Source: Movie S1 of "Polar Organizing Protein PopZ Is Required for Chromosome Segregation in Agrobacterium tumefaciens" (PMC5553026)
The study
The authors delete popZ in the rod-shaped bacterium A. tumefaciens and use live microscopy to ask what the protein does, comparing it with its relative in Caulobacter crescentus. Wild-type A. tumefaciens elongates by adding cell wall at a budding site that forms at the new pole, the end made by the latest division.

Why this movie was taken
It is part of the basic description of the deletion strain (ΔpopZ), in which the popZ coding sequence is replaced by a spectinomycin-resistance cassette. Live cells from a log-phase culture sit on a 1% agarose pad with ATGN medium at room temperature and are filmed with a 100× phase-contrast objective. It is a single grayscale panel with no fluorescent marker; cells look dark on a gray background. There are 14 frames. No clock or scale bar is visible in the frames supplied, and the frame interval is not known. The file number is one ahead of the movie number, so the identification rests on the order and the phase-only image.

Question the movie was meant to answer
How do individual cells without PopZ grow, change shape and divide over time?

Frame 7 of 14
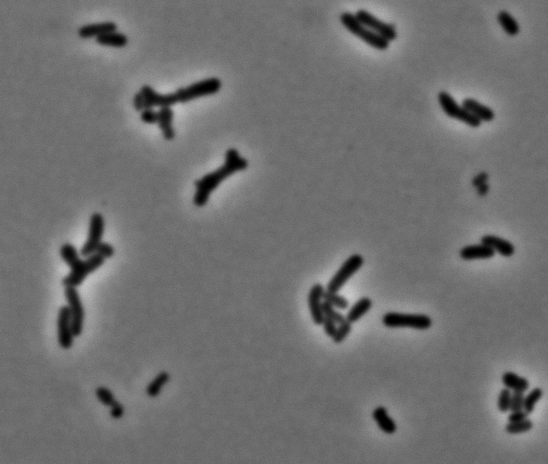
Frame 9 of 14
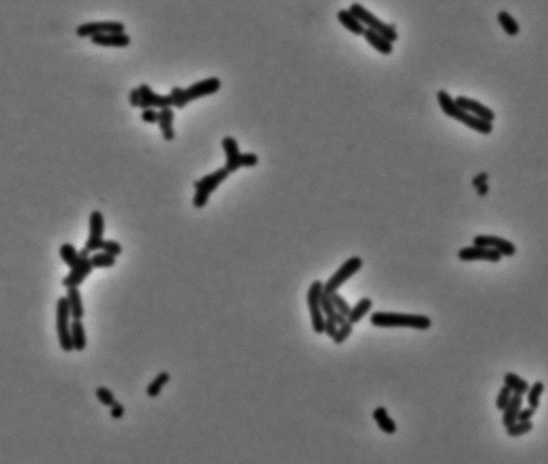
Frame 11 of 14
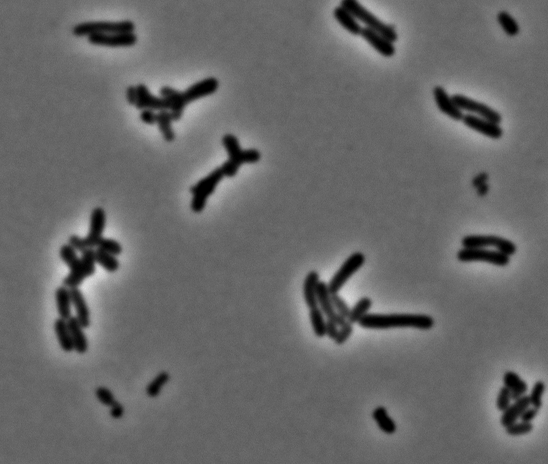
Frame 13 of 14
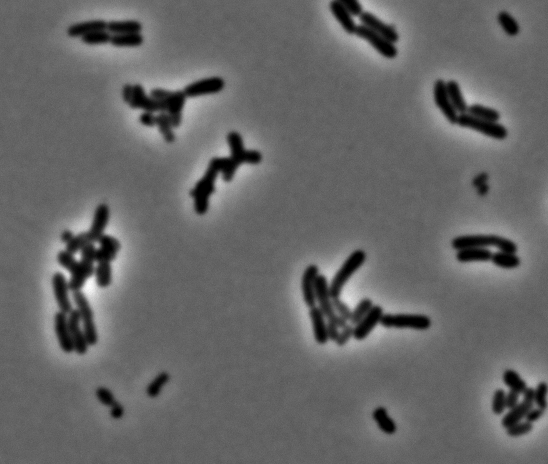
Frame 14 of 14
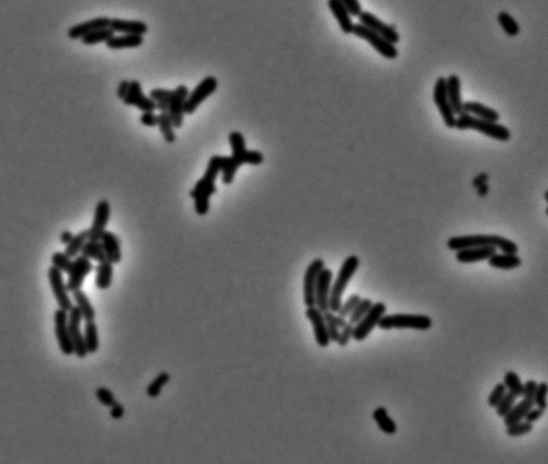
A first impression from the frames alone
Both arms stop together as the neck narrows, and growth restarts at the neck on the branched side first. Seen: the two arms lengthen to similar size by about frame 9, then stop while the neck is thinnest. Wall bulges on the branched side at frame 11 and becomes a prong by frames 12-14. The switch from growth pole to division site is reported for other ΔpopZ cells in the notes (PMC5686542). Less explained here is that two separated tips stop nearly together and that neither tip wins while both grow. Inference: a cell-wide signal or a shared limited pool may feed all tips and be withdrawn when division starts.

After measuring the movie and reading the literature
Forked cell's two growing tips stop at division
In one bacterium lacking PopZ whose growing end had split in two, both tips stopped lengthening within the same 20 minutes as the cell divided, as already described in print for this mutant; in the only other cell we could follow through the same steps, one tip stopped and the other kept growing.

Joint arrest of both tips at division was seen in 1 of the 2 forked cells we could follow through it. The tests of mechanism, wall-label pulses and blocked constriction, cannot be run on these movies.

Agrobacterium normally grows at one end, stops there late in its cycle, divides, and restarts growth at the ends made by division. Without PopZ the growing end can split. Do the two tips then behave as one?

In the forked cell of Movie S1 (20 min per frame) they do. The arms lengthen from 12.4 and 11.8 px at frame 7 to 22.1 and 20.8 px at frame 9, then change by less than 1 px through frame 14, at four thresholds. The neck narrows from about 7 to 3 px between frames 8 and 9, so the order of constriction and arrest cannot be read. Over frames 9-11 the branched side of the neck gains about 10 px and the other side none. Later the siblings touch, and who owns the new bar is unclear. Gradual darkening enlarges even non-growing cells, which would hide an arrest, not create one.

This is largely known. PMC5686542 describes, in the same kind of mutant, a splitting growth pole, elongation at both poles that stops when the cell divides, and new growth at the division site; it concludes that conversion to an old pole seems unaffected. Fig 1C of the source paper appears to show this same cell, bulge included, without comment on the arrest. Figs 3 and 4 show other ΔpopZ cells and do not report it. A fixed shared budget does not fit, since each arm grows at least as fast as the single tip did; a pool scaling with biomass remains possible.

Two other cells, already forked when filming began, keep nearly constant arms for about four hours (M6; M5). They support arms becoming old poles but do not show the stopping moment. The exception is in M5: both arms slow at division, then one stays near 22 px while its sister reaches 32.2 px, with tip-to-tip distance rising from 31.6 to 41.3 px. A neighbouring forked cell changes by about 2 px at most. DivJ-GFP is higher at the stopped tip late on, but not when the arms begin to diverge, so it does not show cause. In M6 only the branched sibling regrows; in M5 both do, so branched-side-first is not a rule.

Verdict: a real event, already in print. Divergent sister tips, seen once, are the part worth following at short intervals in many cells.

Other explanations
1. Shared limited pool withdrawn at division: about 10%, not excluded. Each arm grows 4-5 px per frame against about 3-4 for the single tip before splitting, so a fixed elongation budget does not fit; area rises 9-10% per frame before (f4-5) and after (f8-9) splitting, which a pool scaling with biomass would also give. Area keeps rising through the arrest, suggesting redirection, though darkening inflates later areas.
2. Fixed arm length or separate timers stopping together by chance: about 10%. Against: settled arms are about 13 to 26 px in M5/M6 and one reaches 32 px. For: most settled arms are 21-26 px, and with 20-min sampling in one cell a coincidence cannot be ruled out.
3. Drift, gain or threshold artefact: <3%.
4. Branched-side-first restart as a property of branched cells: cannot tell from 2 cells. The paper reports that daughters without a ParBI centromere do not grow (Fig 4D,E), so a late sibling could be one with poor DNA inheritance; not testable in a phase-only movie.

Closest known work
PMC5686542 (opened; text only, figures not viewable) is nearest: a ΔpopZ growth pole bifurcates at 80 min, both poles elongate and stop when the cell divides at 120-140 min, and the Y-shaped sibling's new pole then splits and grows. Same event, same reading. Left as new in this cell: only the numbers (arm lengths, same 20-min interval) and the branched-side-first order. The M5 divergence of sister arms is not described in the passages read.
PMC5553026 (source, opened): splitting and Fig 1C, no arrest statement.
PMC8262873, PMC5900048, PMC7822825, PMC7327166: search abstracts only; polar growth or division, no forked-tip arrest mentioned there.

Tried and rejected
Ordering arrest against constriction: both fall at frame 9, interval too coarse. Minimum neck width after f10: siblings touch and the minimum jumps to other sites. Assigning the f12-14 bar to one sibling: a light spot stays about 37-44 px from the old pole, but overlap prevents a decision. M6 automatic junctions at frames 8-17 locked to the window edge and were discarded; frames 1-7 and 18-24 used. M5 skeleton branch points from f12 were misled by the touching sibling; ray lengths and tip-to-tip distance (31.6 to 41.3 px, f9-14) used. DivJ-GFP as an early predictor of which arm stops: not supported at f10-11. A second clean Y division in the main movie: crowded clusters only.

